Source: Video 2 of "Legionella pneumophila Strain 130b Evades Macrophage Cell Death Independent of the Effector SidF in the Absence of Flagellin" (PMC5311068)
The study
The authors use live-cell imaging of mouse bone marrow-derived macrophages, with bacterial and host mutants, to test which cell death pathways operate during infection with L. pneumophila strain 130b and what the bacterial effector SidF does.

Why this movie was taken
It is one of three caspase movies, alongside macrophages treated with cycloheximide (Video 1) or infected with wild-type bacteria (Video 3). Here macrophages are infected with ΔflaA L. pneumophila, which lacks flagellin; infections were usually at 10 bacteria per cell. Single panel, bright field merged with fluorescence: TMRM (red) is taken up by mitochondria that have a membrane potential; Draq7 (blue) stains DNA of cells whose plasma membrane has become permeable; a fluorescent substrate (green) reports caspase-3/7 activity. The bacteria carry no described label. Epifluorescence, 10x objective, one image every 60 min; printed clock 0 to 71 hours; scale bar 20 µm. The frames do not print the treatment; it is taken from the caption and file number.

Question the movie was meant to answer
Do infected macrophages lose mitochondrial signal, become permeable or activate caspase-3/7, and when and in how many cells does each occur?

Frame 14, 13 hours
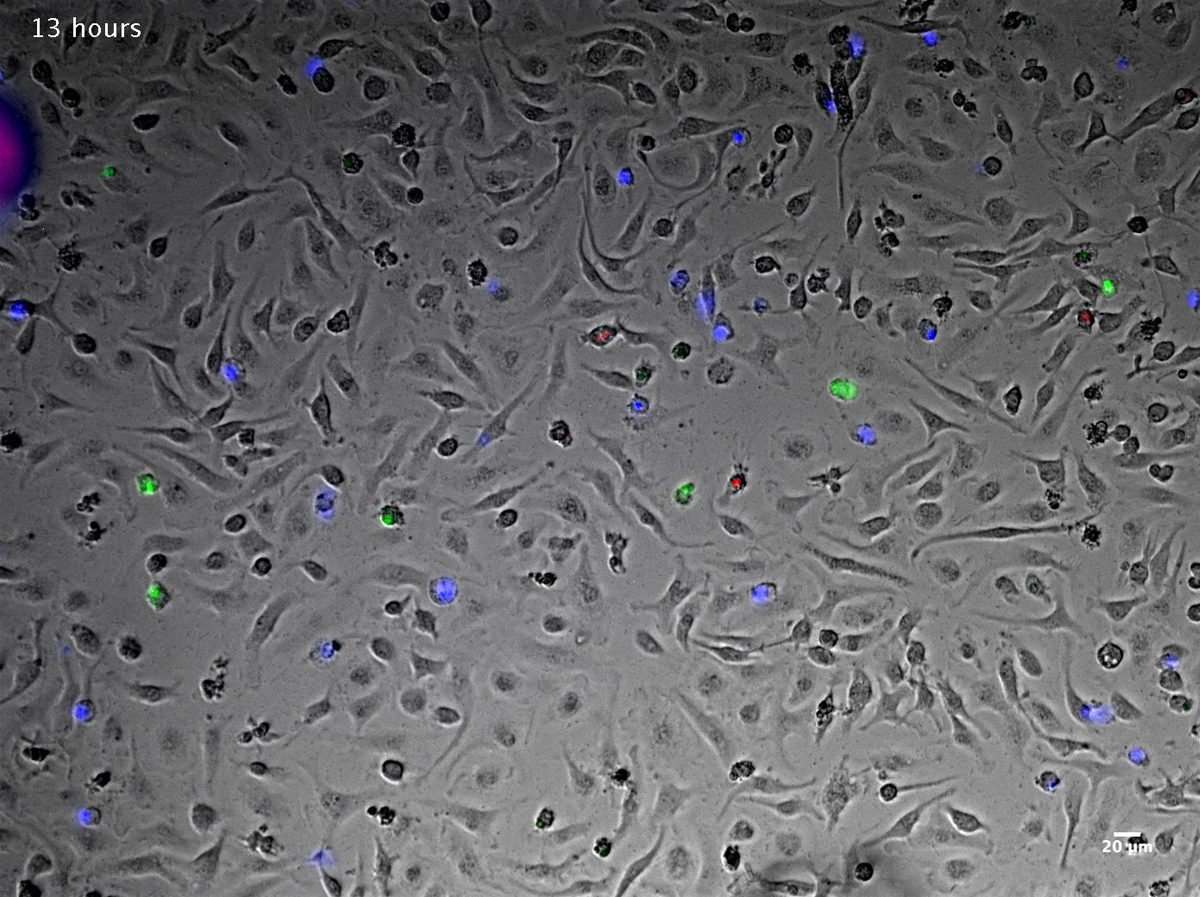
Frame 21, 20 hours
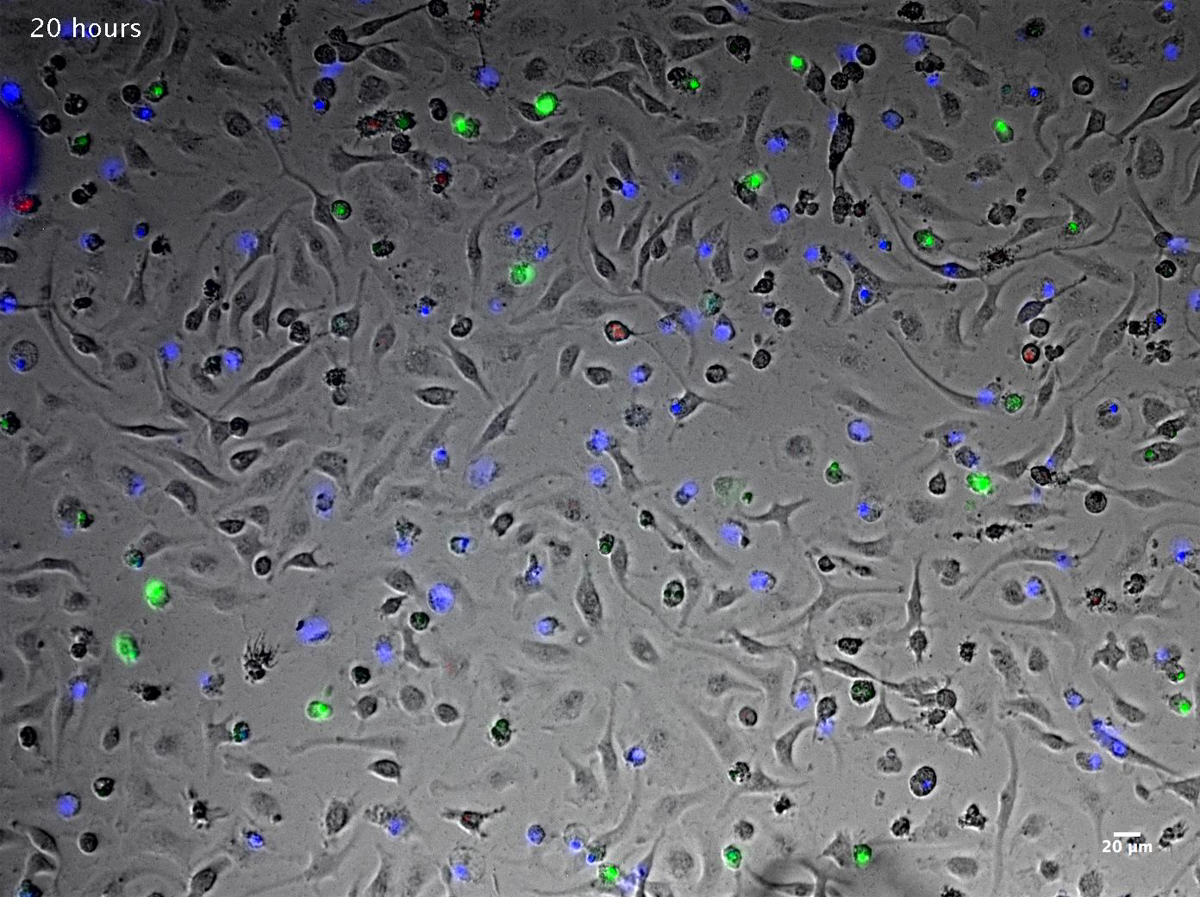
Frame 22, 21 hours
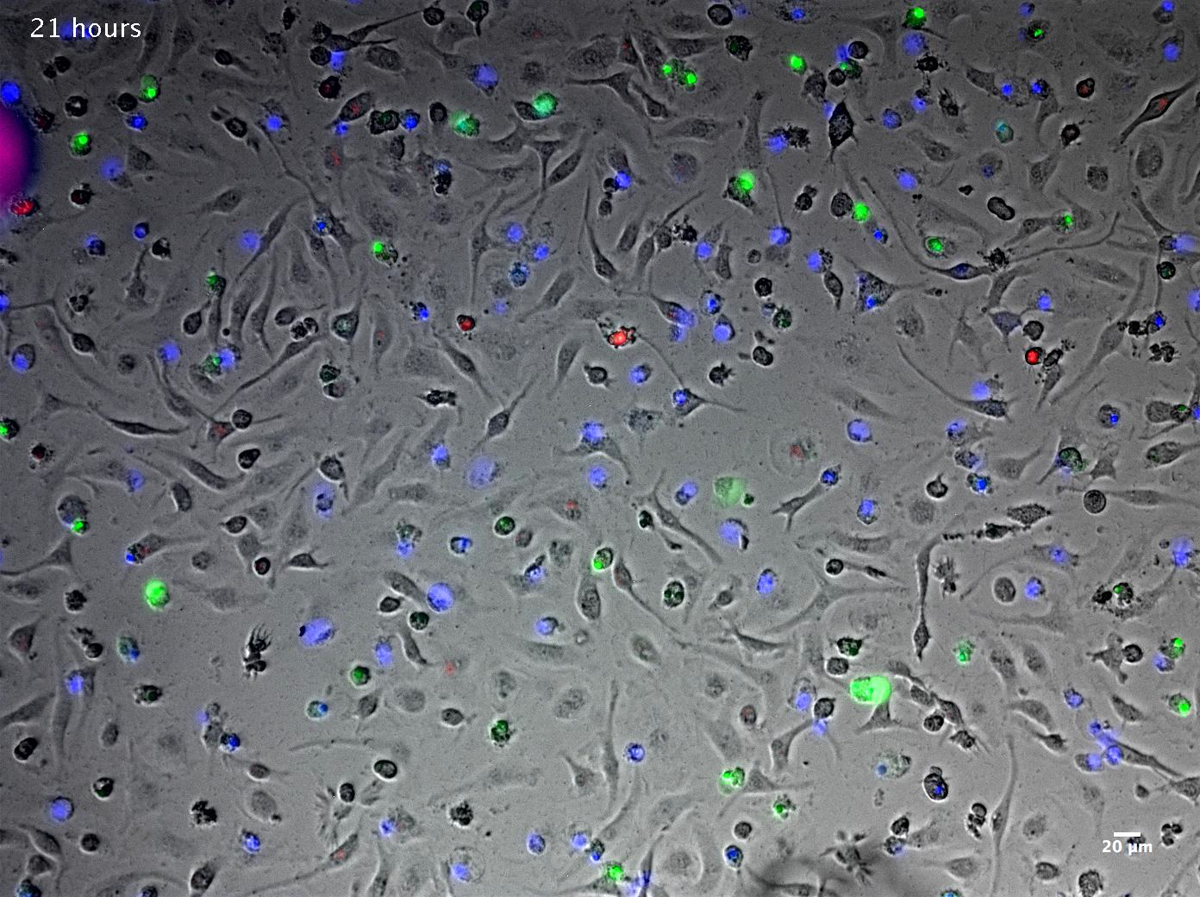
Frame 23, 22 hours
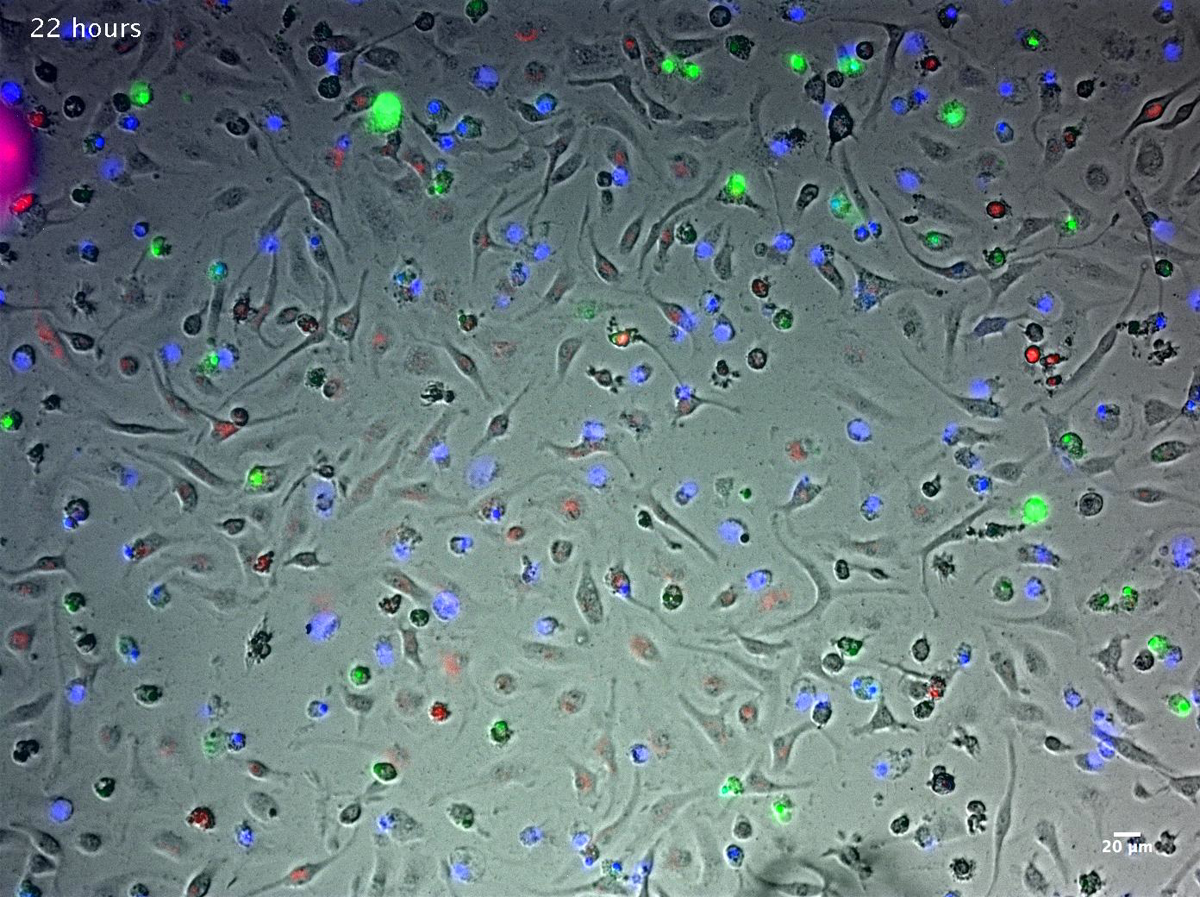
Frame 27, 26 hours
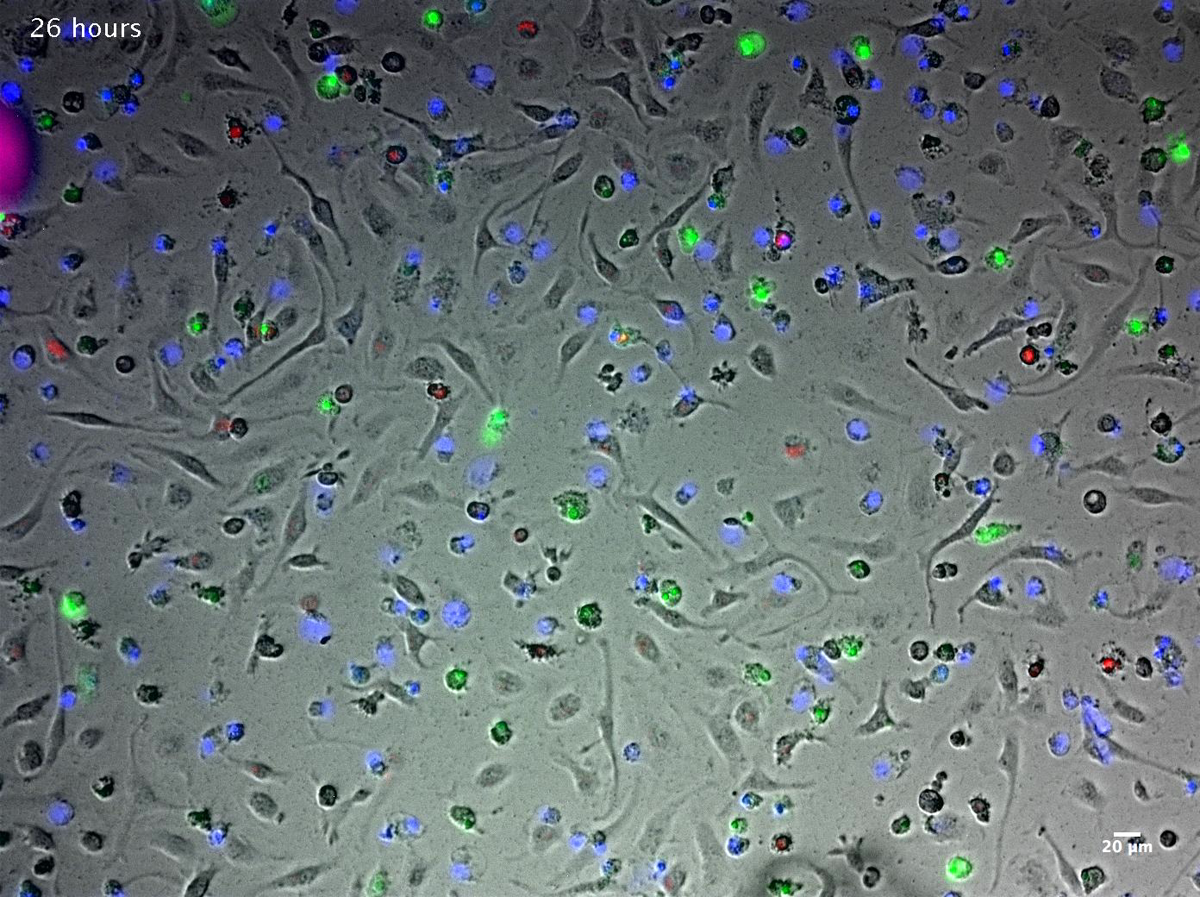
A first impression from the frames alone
One population dies by two routes, and the balance shifts from caspase-negative lysis to caspase-positive apoptosis at about 20-24 hours. Seen: of 58 Draq7 entries followed up to 20 hours, 38 had no clear earlier caspase-3/7 signal, and many were attached, unblebbed cells that became ghosts within one hourly interval. From 23 to 26 hours, 16 of 23 entries came after substrate signal, and from 36 to 44 hours about 28 of 44 did. Known: macrophages can sense flagellin-deficient Legionella through caspase-11. Inference: an early group may hold cytosolic or poorly concealed bacteria and lyse, while later deaths come from translation block, nutrient loss or second-round infection. The changing mixture is more informative than either death rate alone.

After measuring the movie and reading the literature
Infected macrophages die two ways, mix changes
In one filmed field of infected mouse macrophages, 19 of 62 cells that leaked before 20 hours had first switched on the cell-dismantling enzymes caspase-3/7, against 109 of 165 at 24-45 hours; cells that leaked without the enzymes continued to appear, and a drug control changed in the same direction.

Mouse macrophages infected with flagellin-deficient Legionella die over two days in this movie. Does each dying cell show caspase-3/7 activity before its membrane fails?

What is missing comes first. Bacteria are unlabelled, frames are hourly, and no uninfected or mutant movie exists, so neither cause nor infection specificity can be tested. The green channel also drifts from 20 h and jumps at 22 h, the very time of the claimed switch. Before 20 h the trend is only p=0.08, and a test of the 20-21 h deaths using earlier frames holds at one threshold (12/28 vs 11/62, p=0.02) and not at another (p=0.39). The date of the shift is therefore not secure.

The change itself is. Of 302 tracked Draq7 entries, green came first in 19 of 62 before 20 h and 109 of 165 at 24-45 h (p=2e-6). Raising the threshold fourfold leaves 16/62 vs 78/165 (p=0.004). Chance overlap explains about one late death in eight.

Shape gives an independent check of two routes. With green hidden, 24 of 26 green-first cells were condensed or blebbed and 18 of 22 Draq7-first cells were spread (p=2e-7). Shape alone does not establish the time shift (11/24 to 17/24 condensed, p=0.14).

Three points narrow the first reader's account. Leak-first death does not give way: its risk per surviving cell persists while caspase-first death climbs from 0.13 to about 9% per hour. Wild-type infection shifts too (25/112 to 93/171), and so does cycloheximide (49/68 to 200/205), so the direction of change is not specific to this strain or to infection. Leak-first deaths at 4-11 h equal those in cycloheximide (14 and 14); only at 12-19 h are they in excess (29 vs 5).

Mechanism is inference. BAX/BAK loss slows death at 30-40 h but not early, which fits late mitochondrial apoptosis; the small effect of Q-VD speaks against a large role in total death. Caspase-11 loss acts mainly after 20 h and not clearly at higher dose, so it is a poor candidate for the early group.

The paper plots population curves, acknowledges late caspase activity and calls it minimal. It does not order events within cells. The nearest opened paper shows early pyroptosis and later apoptosis in different Legionella-infected dendritic cells. What remains new is a per-cell count in live macrophages, from one field. About 40% of late leak-first cells (24/56) show green at or just after leakage and stay undecided.

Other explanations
1. Gain drift from 20 h makes late green easier to see. For: haze 0 to 23 units over 19-22 h; the pre-20 h trend alone is p=0.08; the 20-21 h test depends on threshold; uninfected TMRM has a bump near 22-25 h (Fig 2D). Against: 16/62 vs 78/165 at the strict threshold 160, and green-first cells have their own shape (24/26). Main cause 0.15; contributes to the apparent date 0.5.

2. Delay between caspase and leak hides apoptosis early. For: cycloheximide also rises from 15/29 (4-11 h) to 34/39 and 200/205; the matched look-back weakens the 20-21 h result. Against: median lag 2 h; at 12-19 h ΔflaA is 16/45 while cycloheximide is 34/39. 0.15.

3. Caspase pulses under 1 h missed early. For: 7 of 19 early green-first cells were green for one frame only. Against: 13 of 16 blind-scored early Draq7-first cells were spread. 0.1.

4. Chance overlap late. For: control 0.13. Against: too small for 109/165. 0.05.

5. Plate-wide stress drives the late caspase wave. For: all 3 movies rise. Against: the paper plots little caspase activity and death in uninfected wells (Figs 1B, 6B), though uninfected death reaches about 30% by 47 h in Fig 4A, which counts for this rival. 0.2.

6. Late pyroptosis with secondary caspase-3/7. For: 24/56 late Draq7-first cells with weak green at leakage. Against: hours of strong green in condensed, Draq7-negative cells. 0.15.

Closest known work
Nearest: PMC12239575 (opened, passages). ΔflaA Legionella in dendritic cells: some undergo caspase-11/NLRP3 pyroptosis early and others caspase-3 apoptosis later, in different single cells. Same two-route, early-then-late logic. Differs: dendritic cells, hours 1-4, MOI 50, fixed-cell markers and knockouts; it says macrophages do not undergo this rapid apoptosis. Left as new: a per-cell count of the two orders in live macrophages over two days, without mechanism.

PMC5311068 (source, opened): same movie, population curves, late BAX/BAK contribution; no per-cell order.

PMC2689937 (opened, passages): caspase-3 apoptosis comes much earlier in DCs than in macrophages. No mixture over time.

PMC8780890 (review, opened, passages): cites apoptosis executed only late in Legionella infection, so late apoptosis is known.

PMC6505044 and PMC7500851 (not opened, abstracts only): pyroptosis-apoptosis crosstalk and flexible death routes in macrophages.

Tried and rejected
Withdrawn from the first version: that the shift is shown to begin before the display change. Gain drift starts at 20 h, the trend before 20 h is p=0.08, and the matched test holds at one threshold only. Rejected as main causes: chance overlap, dead reagent early (cycloheximide), gain alone (strict thresholds). Rejected claims: that leak-first death stops, that all early leak-first death is infection-specific (14 vs 14), and that the time shift is specific to Legionella (cycloheximide odds ratio 15.5). Blind shape scoring supports the two routes but not, alone, the time shift (p=0.14). A check failed on formatting and was rerun as 33. Contact sheets show some tracking errors, including neighbour-cell green, so percentages may be off by 5-10 points (my estimate).

